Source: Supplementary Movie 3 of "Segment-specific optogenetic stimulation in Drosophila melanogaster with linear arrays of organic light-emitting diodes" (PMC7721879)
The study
The authors place third-instar Drosophila larvae on blue organic light-emitting diodes (OLEDs) and film behaviour while light activates (CsChrimson) or inhibits (GtACR2) sensory neurons targeted with the 5-40-GAL4 driver.

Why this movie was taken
It is a dose-response control. The title card gives the genotype as 5-40-GAL4 > CS: the driver crossed to wild-type Canton Special, so no light-gated channel is expressed. Controls were raised on retinal-supplemented food. The larva lies in a water-filled PDMS channel on a large (4 x 4 mm) OLED, placed to light it from about segment A1-A2 backwards and spare the visual system. In the described method larvae are dorsal side up, held by an insect pin at about A5-A6. Imaging is greyscale under 850 nm infrared, with no fluorescent marker. Light pulses last 10 s, with 10 s breaks and rising intensity; on-periods, brightness and a response label are written in the video. Recording was at 25 Hz; playback speed and scale are not stated.

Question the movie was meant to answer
How, if at all, does a larva without a light-gated channel behave under OLED light of different intensities?

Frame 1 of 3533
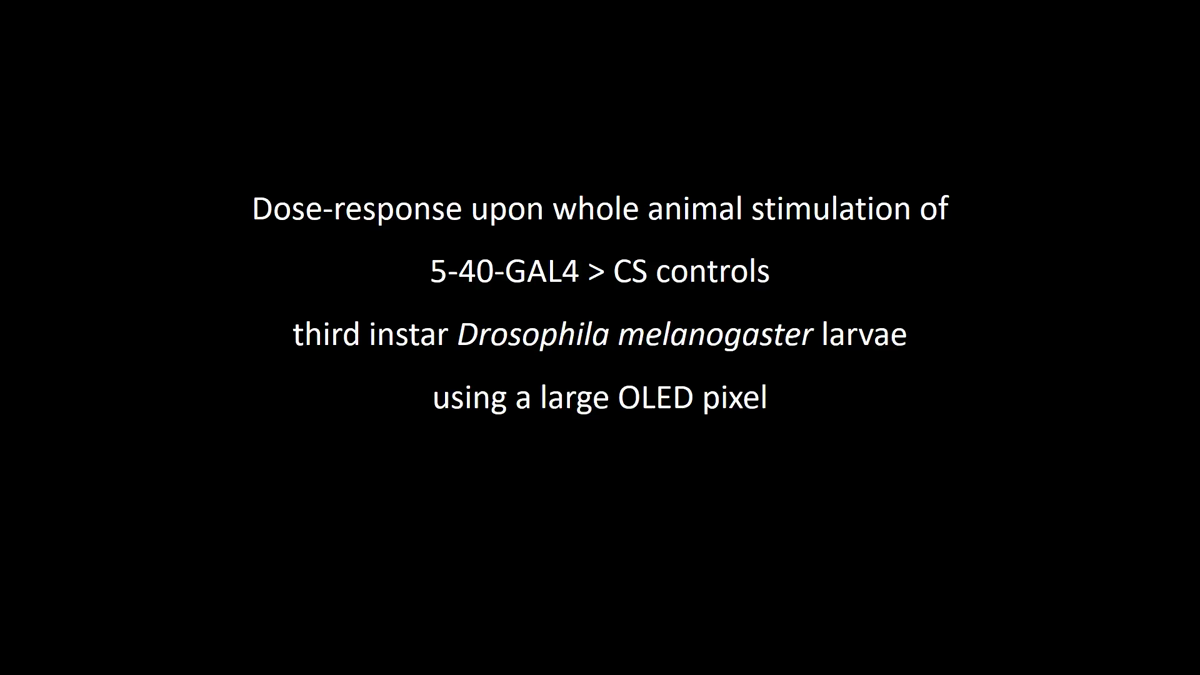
The system is a third-instar Drosophila larva whose body-wall sensory neurons send touch, stretch and noxious signals from each segment into the ventral nerve cord. Motor circuits there drive the segmental muscles in sequence; from other work, forward crawling is a contraction wave running from tail to head, backward crawling is the reverse, and proprioceptive feedback keeps the wave moving at normal speed. Strongly driving or silencing the sensory neurons would therefore be expected to disrupt locomotion.

In this control, 5-40-GAL4 still makes the GAL4 transcription factor in sensory neurons, but the Canton Special cross supplies no UAS-linked opsin gene, so the retinal in the food has no CsChrimson or GtACR2 to bind. Blue light should neither depolarise nor shunt these neurons through a transgene. The larva is not blind, however: in other studies the Bolwig organs detect light in the head, and class IV dendritic arborisation neurons across the body wall respond to intense blue light through Gr28b and TrpA1. Sparing the head reduces the first route but not the second, so rising intensity tests for native photosensitivity, or for heating.

The frame is only the title card naming genotype and stage; no larva is visible yet, so its baseline behaviour is still unknown.

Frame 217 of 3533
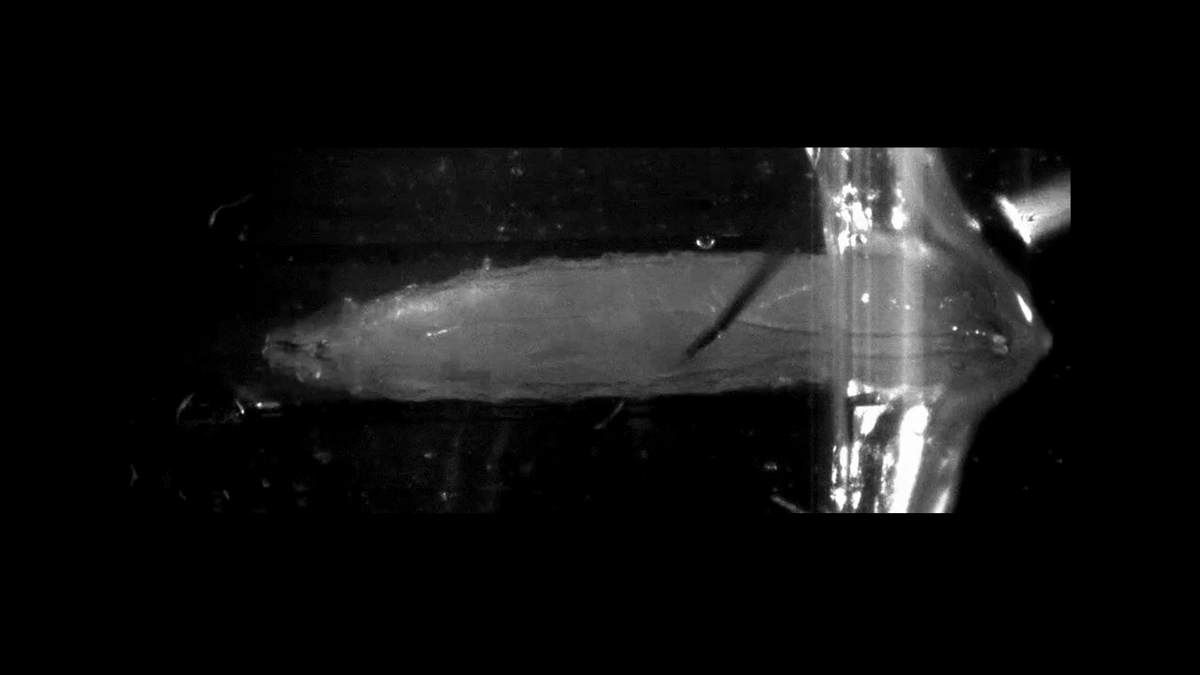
The larva now lies extended along its channel with no light-on or intensity label showing, so this is probably its pre-stimulus state. Its body wall is long and fairly even in width, without an obvious band of shortened segments, so the segmental muscles do not appear to be in a strong contraction wave at this instant. It is also not hunched, bent or rolling, postures that strong nociceptive drive produces in other studies.

The tapered end with dark structures at its tip is probably the head with its mouth hooks. The paired dark lines running toward the opposite end are probably the dorsal tracheal trunks leading to the posterior spiracles. The pin lies somewhat behind mid-body, consistent with A5–A6. That restraint may limit travel and could itself excite mechanosensory neurons, so the baseline is not free crawling. One still posture cannot show whether the animal is actively crawling or resting.

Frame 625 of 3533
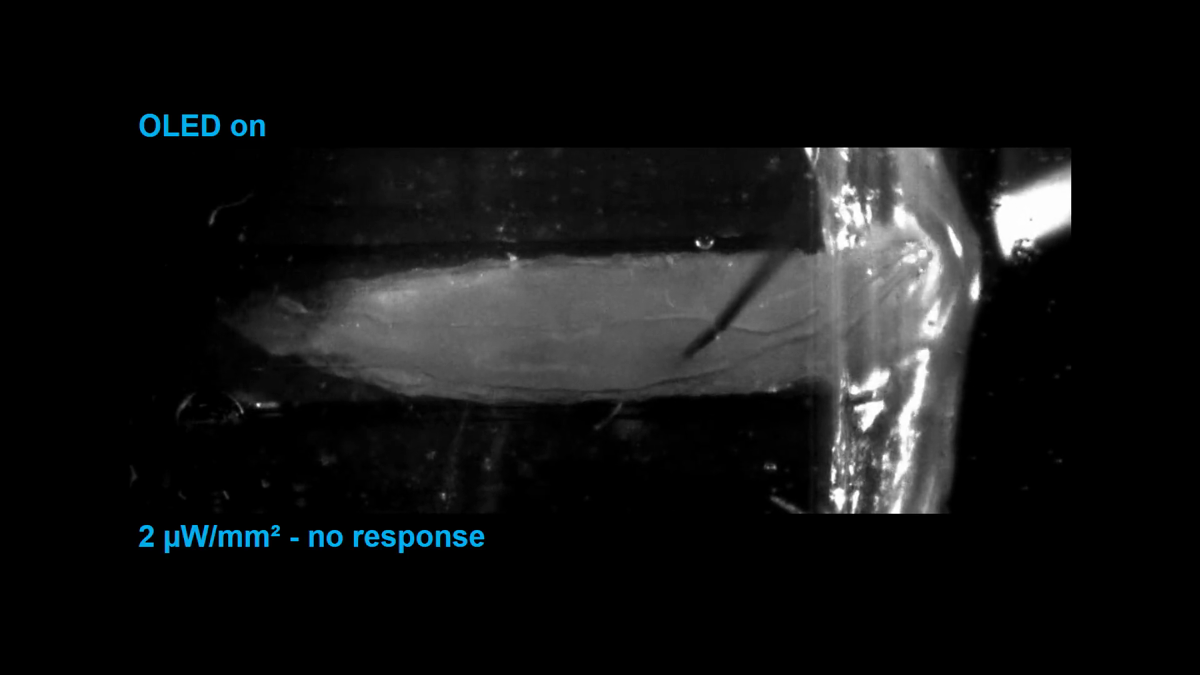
The pinned larva is active rather than resting: in the dark its motor circuits drive one slow stroke, in which the head withdraws, re-extends and withdraws again about 6 s later (taking 10 s pulses of 300 frames as the clock). The tail answers with a shallow pull toward the pin, so movement does not need blue light.

The first pulse, at 2 µW/mm², begins just as the head reaches full withdrawal. The head then re-extends within about a second while the tail is still fully out, reaches its peak about 2 s into the light, and is already easing back by this frame as the tail is pulled strongly in and to one side, carrying the spiracles and tracheae. Head reach and tail withdrawal are both larger than in the preceding dark stroke. Tail shortening with the front carried forward resembles the piston phase of a forward crawl, in which head and tail move together in free larvae (PMC9199175). A wave crossing the pin is not resolved, so struggling remains possible.

The larger stroke coincides with light, but only one complete dark stroke is available for comparison, and the authors score no response. With no opsin, and light probably far too weak for native class IV photosensitivity, spontaneous waxing of the movement fits best.

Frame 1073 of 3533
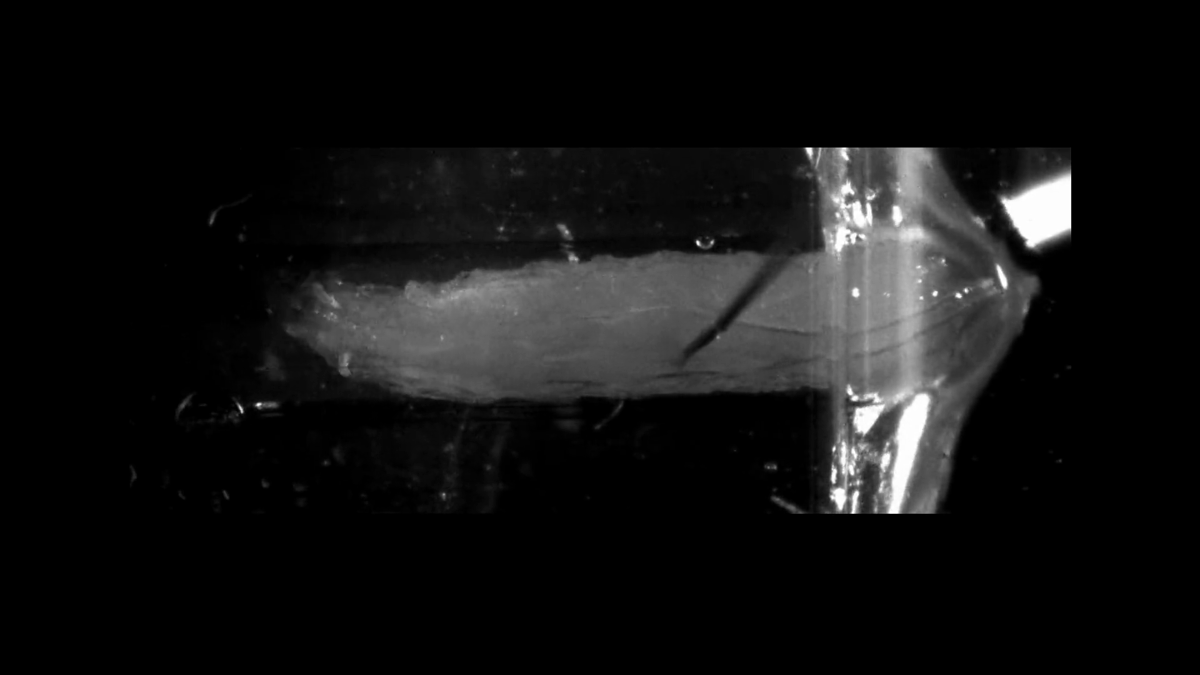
The larva keeps alternating between shortening its front and its rear, both during the first pulse and after it ends, so its motor circuits do not depend on the light. When the head and thorax pull back, blunt and wrinkled, the tail reaches out behind; when the head stretches forward, the tail is drawn in around the pinned segments. Deep tail withdrawals occur twice while the OLED is on and once in the dark. The interval ends just after full head withdrawal, with the tail out and the head flicking forward and sideways.

Strokes last about 5.6 s in the light and 6 s in the dark, against about 6.3 s before light, so 2 µW/mm² does not evidently change the rhythm. During each withdrawal the frontmost segments shorten a few tenths of a second to a second after those just ahead of the pin. That order is expected of contraction travelling from tail to head in a body that cannot advance, although passage through the pinned segments is not followed.

The tail withdrawal in darkness is at least as deep as those in the pulse, and there is no freezing or rolling. Both support spontaneous movement; the larger strokes that began in the pulse simply persist without light.

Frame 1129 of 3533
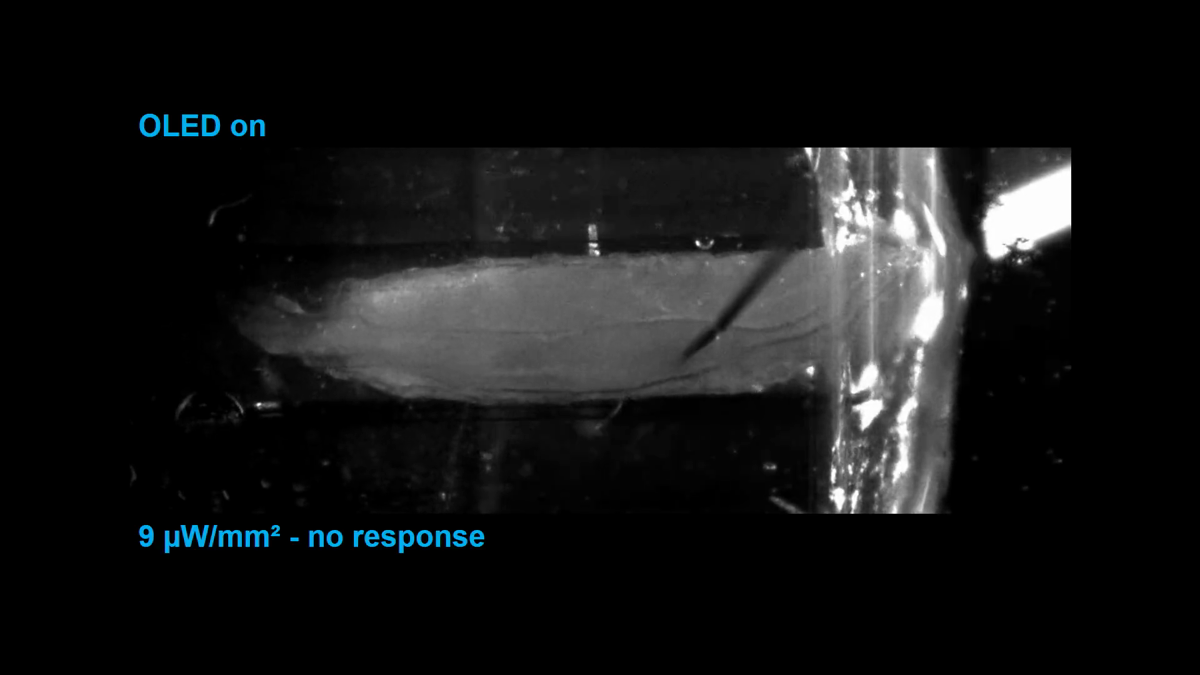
The larva makes another tail-in, head-out stroke while still in the dark, so the 9 µW/mm² pulse cannot have triggered it. After a brief sideways flick, the head re-extends over about 1 s as the tail shortens toward the pin. Most of the head's reach is gained early and is complete before the light appears. The tail pauses briefly, then draws in a last step and to one side, reaching nearly its deepest point before the light comes on.

The overlapping forward movement of both ends suggests that posterior shortening pushes hemolymph and gut forward into relaxed anterior segments. In free larvae this is the piston phase, in which head and tail move together at the start of a stride (PMC9199175). No wave is resolved crossing the pinned segments here.

The onset of brighter light produces no visible freeze, hunch or reversal, matching the authors' no-response label, though most of this pulse is still to come.

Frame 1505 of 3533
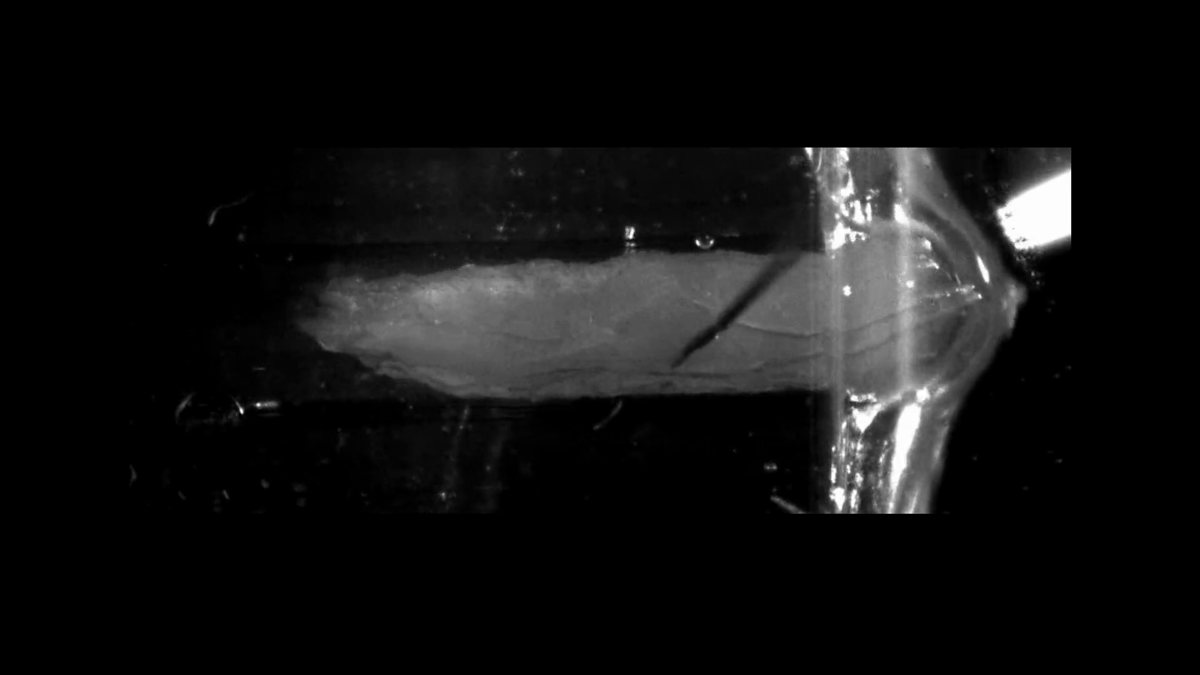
The larva's motor circuits keep alternating front and rear shortening throughout the 9 µW/mm² pulse and on into the dark, with strokes of about 5.0–5.6 s, close to those before it. In the light the head withdraws as the tail extends, reaches fully as the tail is drawn deeply in, and withdraws again, blunt and wrinkled. It then begins a second full reach about 1.5 s before light-off. The head is near full reach and the tail almost fully drawn in when the light goes, so the stroke simply finishes in the dark before the head and tail reverse again.

The two ends are not rigidly coupled: each reach starts while the tail is still fully out, and the tail keeps drawing in after the head has begun to retract. That lag fits segmental contraction out of step along the body better than fluid displacement alone.

The light therefore neither arrests nor evidently reshapes the rhythm, consistent with absent opsin and no visible native photoresponse at this dose. The extended tail bulges the water surface at the channel end, which may bring the posterior spiracles near air, but crawling against the pin explains it equally well.

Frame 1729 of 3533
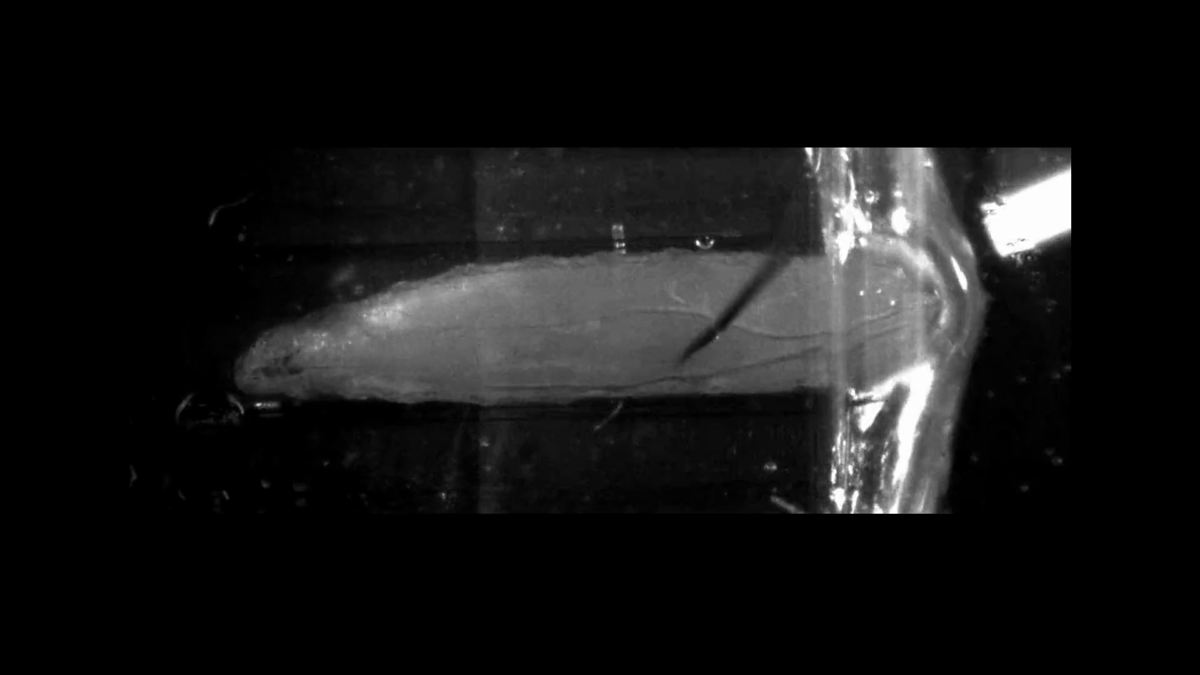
The larva's motor circuits run through a full cycle and into the next in the dark, with similar postures recurring about every 160 frames (roughly 5.3 s, from the 300-frame length of the 10 s pulses). That regularity favours a central crawling rhythm over irregular struggling against the pin, and it gives a light-free baseline.

In both reaches the head begins to re-extend while the tail is still fully out; the tail then draws in as the head nears full reach. This weakens my earlier idea that tail shortening starts the head's reach: relaxing anterior muscles, perhaps with pressure from mid-body contraction, probably start it, and posterior contraction follows. Wave direction is not resolved here.

The last reach bends sideways, bringing the mouth hooks to the channel wall. A faint light boundary now crosses the anterior body, so the next OLED pulse has just begun. The reach and its bend were both present about half a second before the light appeared, so the light started neither.

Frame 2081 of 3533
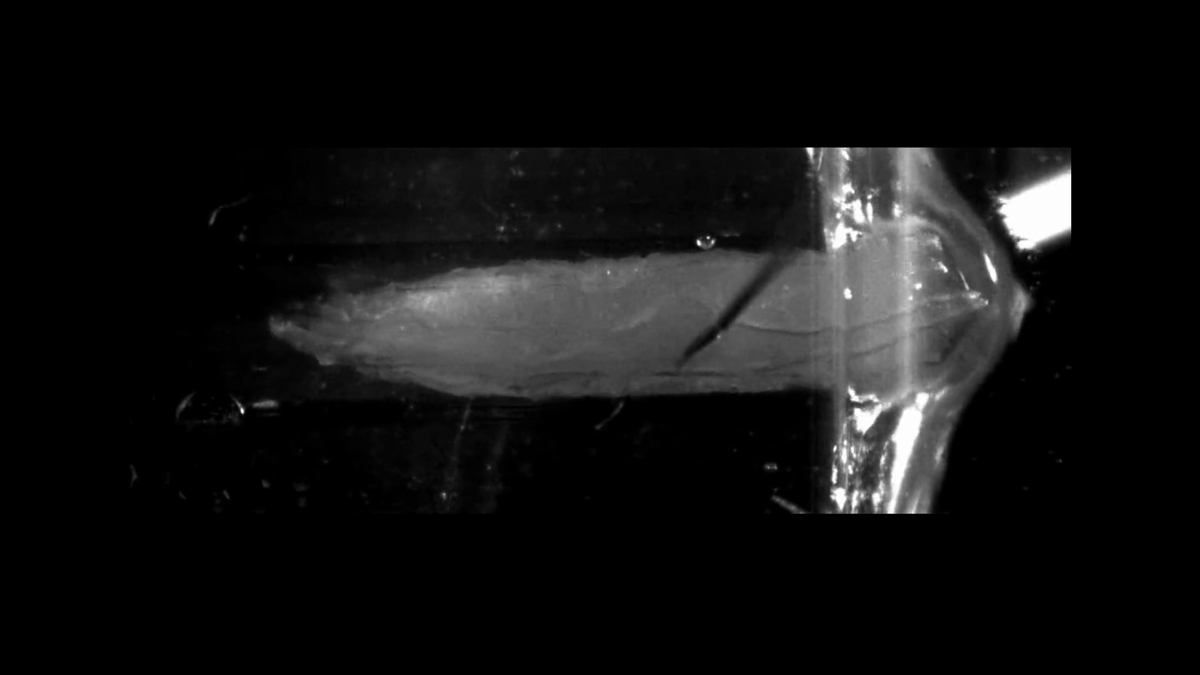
The larva's crawling rhythm runs through the 15 µW/mm² pulse without arrest. Twice the head withdraws while the tail reaches out, and each time the head then extends as the tail is drawn in. The bend present at pulse onset does not persist: the head soon straightens and stays narrow. It was therefore probably brief exploration or steering, not sustained turning from light.

Strokes now last about 4.8 s, against about 5.3 s in the preceding dark and about 6 s at the start. This is a small step in a shortening that has also continued through dark breaks, so gradual warming-up of the motor circuits explains it as well as light does. Without opsin, a modest native class IV effect remains possible but undemonstrated.

After light-off, the head is partway through its withdrawal and the tail is still moving out. The stroke continues as in the light, with no abrupt release from inhibition.

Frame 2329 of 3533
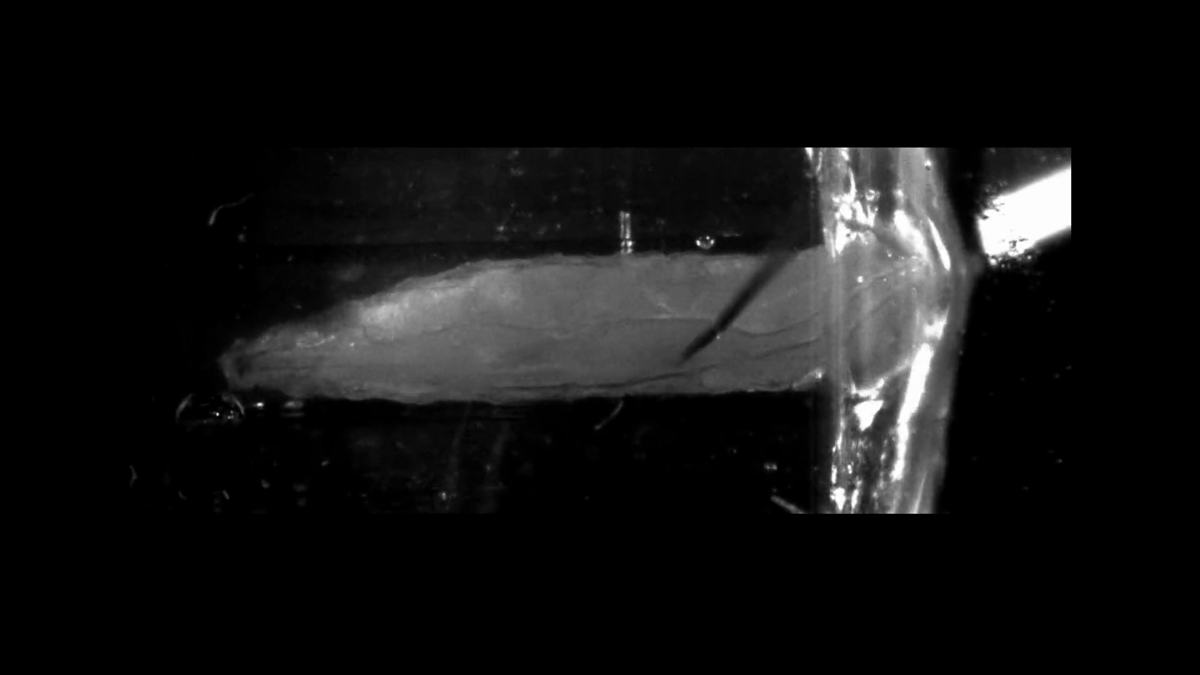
With the OLED off, the larva's segmental circuits carry on crawling through almost two more strokes. The tail stays fully out while the wrinkled anterior segments begin to lengthen. It then draws in as the head reaches, and next extends again as the head pulls back into a blunt, folded shape. The second stroke repeats this, ending with the head at full reach and the spiracles and tracheae drawn in to one side.

Strokes last about 4.5 s in this dark break, no longer than the 4.8 s during the 15 µW/mm² pulse. The rhythm therefore does not slow when the light goes; its slow quickening since the start of the recording continues without light, as expected of drift in arousal or temperature rather than a response to each pulse.

The head also swings to the channel wall on this last reach, with no light on. It is probably exploratory searching for a foothold while the pin prevents progress.

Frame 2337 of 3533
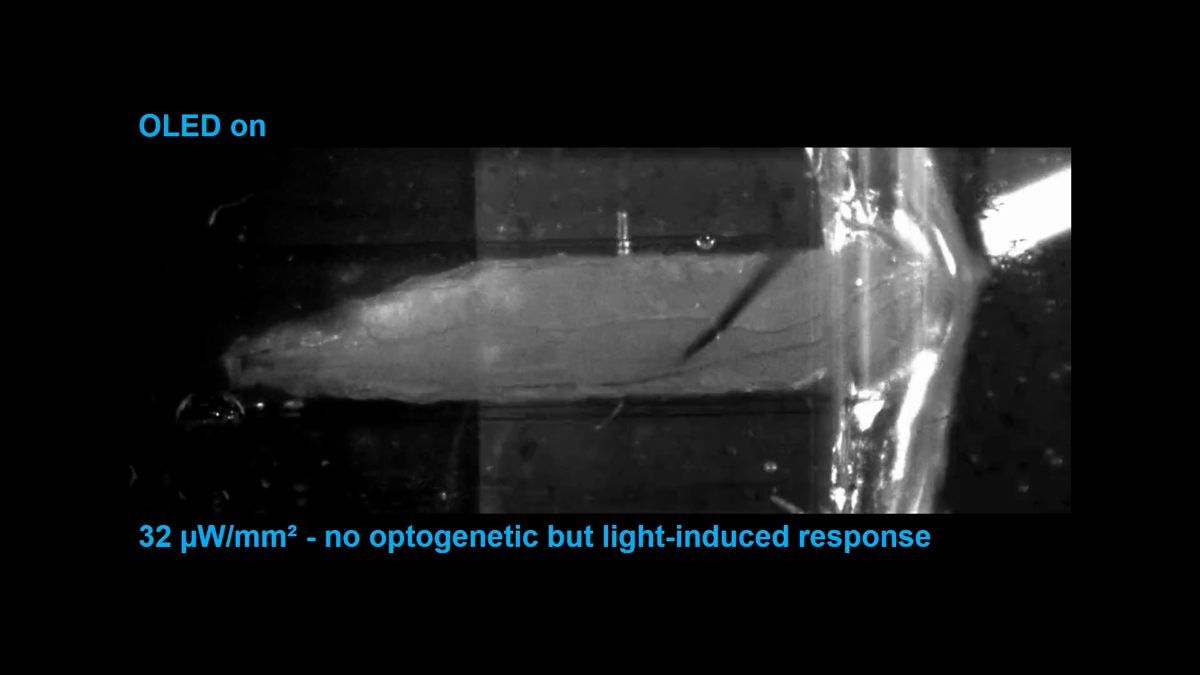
The larva meets the 32 µW/mm² pulse at the end of a forward reach, and its motor output barely changes over these first eight frames. The anterior segments stay extended with the mouth hooks near the channel wall, and the tail moves out only slightly, as it does after reaches in the dark. There is no abrupt hunch, freeze or roll.

The authors label this dose a light-induced, non-optogenetic response, but no such response is visible yet. If one follows, native photoreception must be considered, since no opsin is expressed. Light falls behind roughly the first third of the outstretched body, reaching abdominal class IV neurons while the head lies outside it. Those neurons generally need stronger light in other studies, so scatter reaching the more sensitive Bolwig organs is an alternative. Head withdrawal would also carry those organs closer to the lit zone. Warming seems unlikely to act this quickly.

